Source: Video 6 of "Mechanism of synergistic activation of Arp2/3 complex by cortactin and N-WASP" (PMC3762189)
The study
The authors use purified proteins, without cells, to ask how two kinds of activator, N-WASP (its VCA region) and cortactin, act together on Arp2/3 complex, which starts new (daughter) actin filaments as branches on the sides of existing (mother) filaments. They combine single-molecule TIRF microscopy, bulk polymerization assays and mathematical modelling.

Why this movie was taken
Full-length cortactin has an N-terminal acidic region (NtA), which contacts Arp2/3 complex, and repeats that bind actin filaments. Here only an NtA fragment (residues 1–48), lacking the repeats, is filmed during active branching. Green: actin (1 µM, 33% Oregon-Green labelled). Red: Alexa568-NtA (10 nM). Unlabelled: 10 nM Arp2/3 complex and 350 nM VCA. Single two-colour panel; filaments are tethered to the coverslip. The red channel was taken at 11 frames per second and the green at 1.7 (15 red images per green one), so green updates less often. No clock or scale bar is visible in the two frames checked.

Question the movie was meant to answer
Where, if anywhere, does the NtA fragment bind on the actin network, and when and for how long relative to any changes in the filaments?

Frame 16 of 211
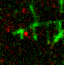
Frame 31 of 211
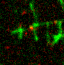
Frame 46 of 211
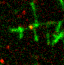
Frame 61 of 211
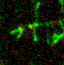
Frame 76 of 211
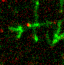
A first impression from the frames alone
One NtA fragment stays at the base of a stub while the stub emerges as a probable daughter. Frames: NtA appears by frame 19 and remains until frame 71. The stub brightens and extends away from it, and after NtA is lost the stub persists and lengthens to the end. Established knowledge: NtA contacts Arp2/3 complex, and this fragment lacks the filament-binding repeats. Inference: the Arp2/3 complex contact alone can hold the fragment for seconds at a nascent branch despite excess VCA. Two cautions: a faint hint of signal may already lie at the stub tip at frames 13-16, so arrival is not sharply timed. The glass-held molecule used as a mobility control is mostly dark after about frame 31, so the wobble comparison is only partly matched in time.

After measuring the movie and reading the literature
Cortactin fragment stays while an actin branch emerges
In one recorded event, a single glowing piece of cortactin appears on an actin filament, stays while a new side branch comes into view beside it, and disappears while the branch keeps growing, which is the same event the authors show and explain.

The decisive controls are absent: this is one event, Arp2/3 complex is unlabelled, and no movie shows the fragment without Arp2/3 complex.

Cortactin touches Arp2/3 complex through its acidic N-terminus and holds filaments through its repeats. This movie asks whether the acidic fragment alone can sit on a branch being made.

The first reader's observation holds for that one event. At the base of the later stub, red is at background through frame 18, steps up at frame 19, stays for 53 consecutive detections, and is gone by frame 72. The suspected early signal at frames 13-16 is noise. Each green image is held for 15 red frames, so actin is timed coarsely. The stub region stays at baseline through frame 46, rises from frame 47, and lengthens after the red is lost. Red starts and ends within held green images, so it is not bleed-through.

The interpretation is only partly supported. Against it: 6 of 7 long tracks in this field lie off actin, brief spots show no enrichment on actin, and the one wobble control matched in both time and brightness shows no significant difference (14 points each, p = 0.49). For it: the spot sits on the base of an emerging branch, and wobbles more than bright off-actin spots in other windows (p below 1e-6) and, more weakly, than three dim ones in overlapping frames. I judge binding at the junction about 80% likely; that the contact is Arp2/3 complex is inferred from known biochemistry. Whether the fragment came before nucleation is undecided: the stub is unresolved at arrival, but extrapolated onset ranges from before the movie to frame 21. Loss may be release or dye photophysics, since a neighbouring off-actin site goes dark and relights.

One full-length cortactin event in Video 5 shows the same order.

Nothing here is new. The source paper's movie title, text and Figure 8D montage describe this same molecule, with an arrow on it, and say it stays about 4.5 s after nucleation. The authors draw the same inference, and Figure 3E shows that the fragment does not inhibit in bulk. Later cryo-EM places this region on Arp3; the companion study shows WASP leaving before growth.

One caution for anyone measuring lifetimes: the figure's time labels, matched to frames by eye, imply about 5 red frames per second, not the stated 11, so the dwell is about 5 s or about 10 s.

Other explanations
1) NtA stuck to glass under the filament, about 15%. For: 6 of 7 long tracks are off actin, some returning to the same sites; no significant wobble difference in the time- and brightness-matched window (p = 0.49). Against: larger wobble than bright off-actin spots in other windows (p below 1e-6) and than three dim overlapping ones (p 0.0025-0.02, with the SD caveat); position on a branch base. 2) NtA joined a daughter that already existed but was unresolved, about 50% for the order alone. For: pre-existing green at the site and extrapolated onset near frame 1. Against: stub region at baseline until frame 46. Compatible with the main explanation. 3) Signal ends by bleaching or blinking rather than release: open. The neighbouring off-actin site is dark at about frames 33-77 and relights at 78-92 and 116-136, by blinking or rebinding. Figure 6 supplement 1 tests bleaching for cortactin on filament sides, not NtA at this frame rate. The dwell is then a lower limit. 4) Green bleed-through into red: rejected, since red starts at frame 19 and ends at 71-72 inside single held green images. 5) Stub swung into view: unlikely, because length increases over ten green images, although stub brightness is not strictly monotonic (152, 129, 142, 150, 139, 154, 136).

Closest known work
Nearest: PMC3762189 (opened; the source), same molecule, same reading; nothing biological is left as new. PMC3762362 (opened, passages): labelled WASP VCA leaves filament-bound Arp2/3 complex before daughter growth, the opposite behaviour of the other activator; not NtA. PMC11102864 (opened, passages): cryo-EM of cortactin at branch junctions, NtA residues 21-79 on activated Arp3; structural basis, no NtA timing in the passages. PMC10613254 (opened, passages): cryo-EM of cortactin 1-76 on Arp3 at the NPF acidic-region site; no nascent-branch imaging in the passages. PMC6057921 (opened, passages): yeast Abp1 at junctions; cites the source for cortactin staying during daughter elongation.

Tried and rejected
Event detection over the field: 292 tracks; 46 of 236 short events on actin (19%) against an actin area fraction of 18%, so brief red spots show no enrichment on actin. Six of 7 long tracks are off actin. A few 9-18 detection events lie on actin (x32 y35 frames 74-95, x20 y34 frames 89-100, x15 y39 frames 153-163), dim and not resolved into junction or side binding. One-frame spots at frame 76 near the stub tip and frame 185 near the junction are too brief to interpret. Stub-onset extrapolation was too imprecise to order binding and nucleation. Time-matched wobble test: not significant against the bright spot, weakly significant against three dim ones. Elongation as a clock: about 0.04 px per frame at roughly 0.1 micrometre per px favours the slower frame rate, but pixel size was inferred from the figure, so kept as a side note.

